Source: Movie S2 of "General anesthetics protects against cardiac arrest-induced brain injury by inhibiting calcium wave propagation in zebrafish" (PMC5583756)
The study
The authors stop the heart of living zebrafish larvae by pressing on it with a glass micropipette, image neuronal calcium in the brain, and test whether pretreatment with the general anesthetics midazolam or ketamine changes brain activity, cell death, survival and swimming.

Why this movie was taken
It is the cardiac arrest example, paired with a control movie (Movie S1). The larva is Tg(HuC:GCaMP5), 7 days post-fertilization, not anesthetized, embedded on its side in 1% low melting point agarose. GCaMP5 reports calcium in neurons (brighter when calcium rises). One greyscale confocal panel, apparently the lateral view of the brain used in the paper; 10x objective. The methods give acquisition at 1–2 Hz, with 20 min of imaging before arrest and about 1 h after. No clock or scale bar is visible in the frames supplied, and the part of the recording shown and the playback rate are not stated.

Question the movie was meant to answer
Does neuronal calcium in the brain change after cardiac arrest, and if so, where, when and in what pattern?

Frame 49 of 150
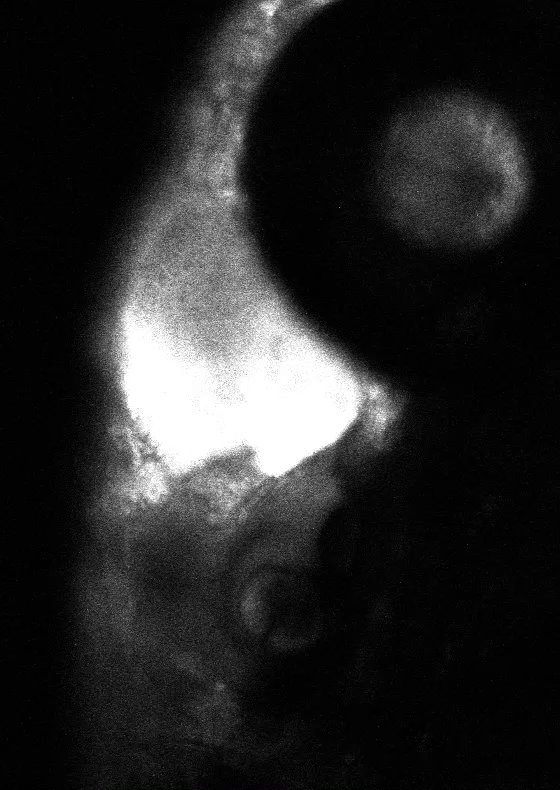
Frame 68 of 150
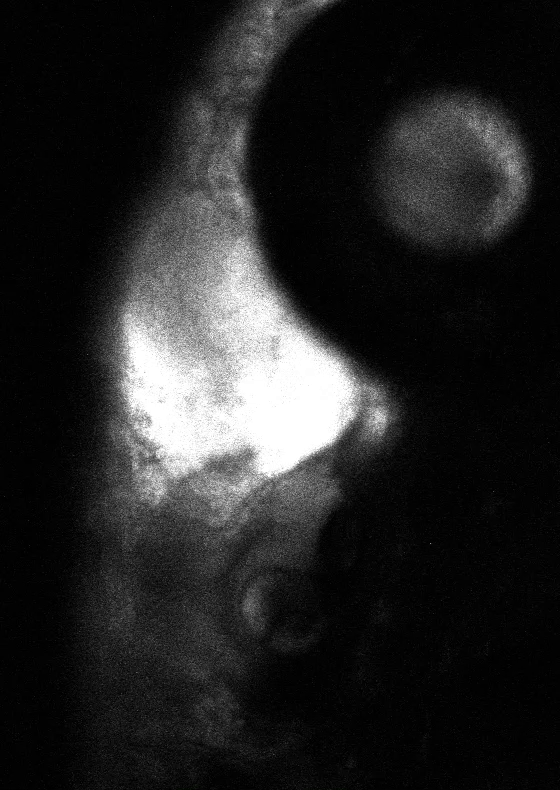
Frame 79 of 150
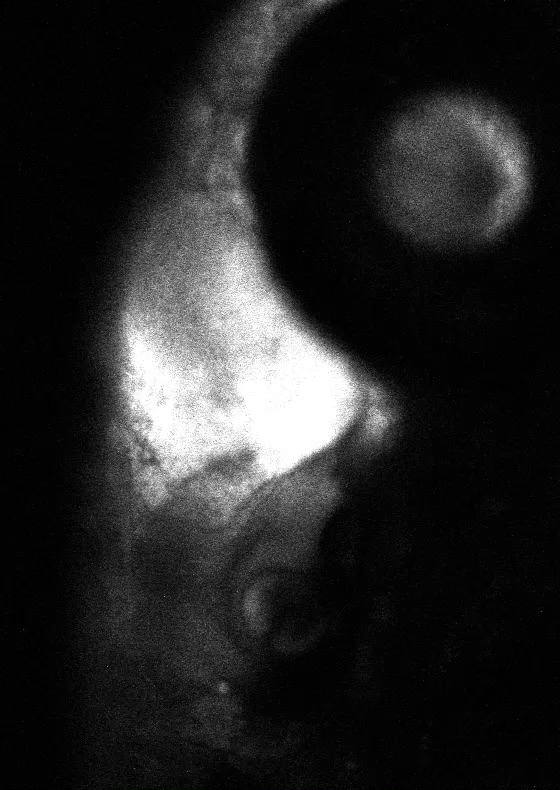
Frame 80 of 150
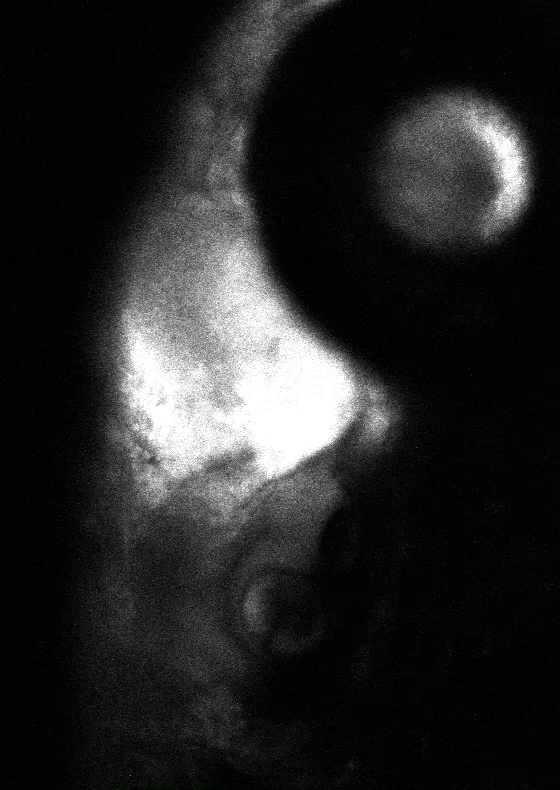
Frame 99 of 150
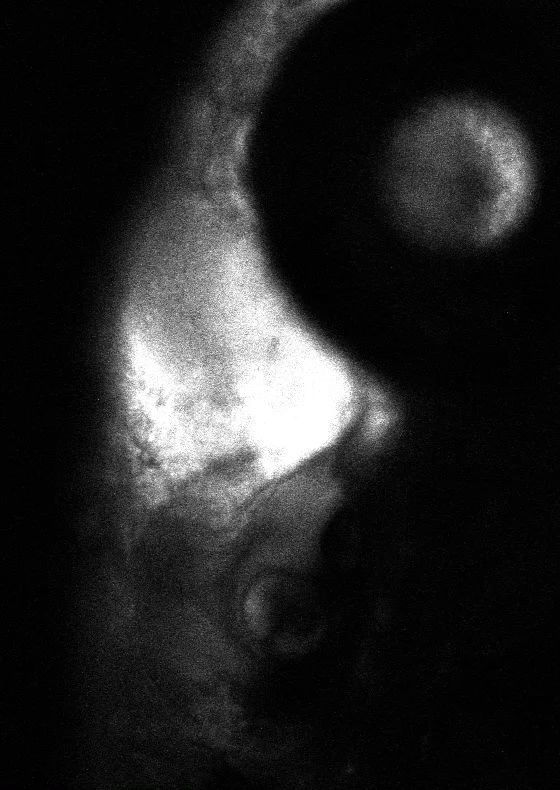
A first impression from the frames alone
The retina has its own delayed, one-sided and quickly reversed calcium jump. Frames: about forty frames after the brain surge, the ventral crescent rises steeply in one frame (80), with little rise elsewhere in the visible retina, and most of the jump is gone by 86. Brain brightness is nearly unchanged, so illumination or gain is not the cause. The background does not mention the retina. It is unexplained why only one sector responds and why it recovers when the midbrain does not. Inference: local retinal spreading depolarization, a different oxygen supply, or a light response are all possible. The pigmented eye hides most of the retina, so the event may be larger than it looks.

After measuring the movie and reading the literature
Retina's late calcium-signal jump after cardiac arrest
In one larval zebrafish, long after the brain's calcium wave had followed heart stoppage, tissue seen through the pupil suddenly brightened as if with its own calcium surge, though smaller flashes tied to eye movement also occur in the control fish.

What cannot be tested comes first. There is one arrested eye, no second arrest movie, no voltage or reference colour and no clock. One test also came out against my earlier account: the control eye is not quiet. Its ventral pupil brightens abruptly by 21-25% at f22, f70 and f96 and relaxes, each time as the eye shifts ventrally and the dorsal pupil dims. Small ventral flashes therefore belong to normal life, or to eye movement.

The event in the arrested fish (1 of 1) is real and larger. At f80 the ventral crescent goes from 93 to 157 grey levels, about 72 times its usual step; a sector chosen without reference to the event rises 79%. Brain, ear and pigmented eye stay flat, and no block outside the eye exceeds z=5. It lacks the control's signature: landmarks stay within 3 px with no ventral shift, and the dorsal pupil brightens. Moving the previous image by up to 4 px changes the crescent by no more than 5.3 levels. Rotation and focus change remain open.

The first reader's contrast with the midbrain fails. Tectum and telencephalon also peak and decay, with constants of 3.3 and 4.9 frames against 3.0. The crescent later regains 70% of its jump, but the eye drifts then and the dorsal pupil dims, as in the control's eye movements, so I do not count this second rise as biology.

I infer a spreading-depolarization-like calcium event in retinal neurons, about 0.55 likely. The rise, decay and plateau resemble the brain's, and retina is known to support spreading depression, even without blood vessels. Against this, the telencephalon decays more slowly, neither tectum nor telencephalon rises again, and the crescent had crept upward for 40 frames beforehand. Spread along it is unresolved. A visual or spontaneous response (0.2) and an eye movement (0.15) are the serious rivals. The one-sidedness may only mark where retina was in view.

Fig. 2b's labels suggest 12 s per frame and a lag of about 8 minutes. The paper's four figures and text do not treat the eye, and its image series end at 48 s. The nearest known result is the paper's own brain wave; what is left as new is a late signal in one eye. The authors' recordings of the other arrested fish, scored for pupil brightness together with eye position, would show whether it recurs without movement.

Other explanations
Visual or spontaneous retinal response, including one to an eye movement or to light: about 0.2. For: control ventral steps have the same place, sudden rise and relaxation. Against: about three times smaller, always with a ventral shift in the three large ones, which f80 lacks; the brain is unchanged. A flash between scans, or a response exaggerated by ischaemia, is not excluded.
Eye rotation, focus change or twitch exposing brighter retina: about 0.15. For: control steps coincide with movement; the arrested eye drifts after the event; the arrest-fish twitch at f38 changed the crescent too, though downward (58.7→53.8). Against: landmarks within 3 px, dorsal brightening, 4-px shift test at most 5.3 against 64.1. Pure rotation or axial motion is not measurable here. It is a leading candidate for the second rise.
Non-calcium fluorescence (pH, flavin, swelling): about 0.08. No reference channel; more plausible for slow changes than for a one-frame step.
Gain, splice or scattered brain light: <0.02.
Spread of the brain wave through the optic nerve, instead of a separate retinal start: cannot be separated from the best explanation, since the nerve is hidden.

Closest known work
Nearest: PMC5583756 (source, opened): the brain calcium wave after arrest in this fish. Left as new: a separate late signal in the eye of 1 fish.
PMC11790490 (opened): electrical stunning gives slow calcium waves in larval zebrafish tectum, which its authors compare with the 2017 arrest wave; different trigger, no retina in the passages read.
PMC12540463 (opened): potassium-evoked spreading depolarization in zebrafish tectum ex vivo; no retina result in the passages read. It cites Terai 2021 in vivo, not opened.
PMC4802317 (opened) and PMC4182258 (abstract opened): spreading depression in chick retina, which lacks blood vessels; not caused by arrest.
PMC10034194 (opened): neonatal rat cortex slices depolarize, recover for a time, then depolarize terminally; loosely like the jump, fall and second rise, if that rise is biological.
PMC3252980 could not be opened. Ten searches returned no calcium imaging of retina in vivo after cardiac arrest.

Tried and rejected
Rejected as causes of the f80 jump: gain or illumination, splice, scattered brain light, saturation, and in-plane shift up to 4 px. Rejected claims: 'recovers when the midbrain does not' (tectum and telencephalon also fall, and the crescent rises again) and my own 'no step in the control eye'. Not shown: propagation along the crescent, as every row steps in f80. Thresholded pupil centroids and half-maximum edges vary with brightness, so gain-independent landmarks were added.

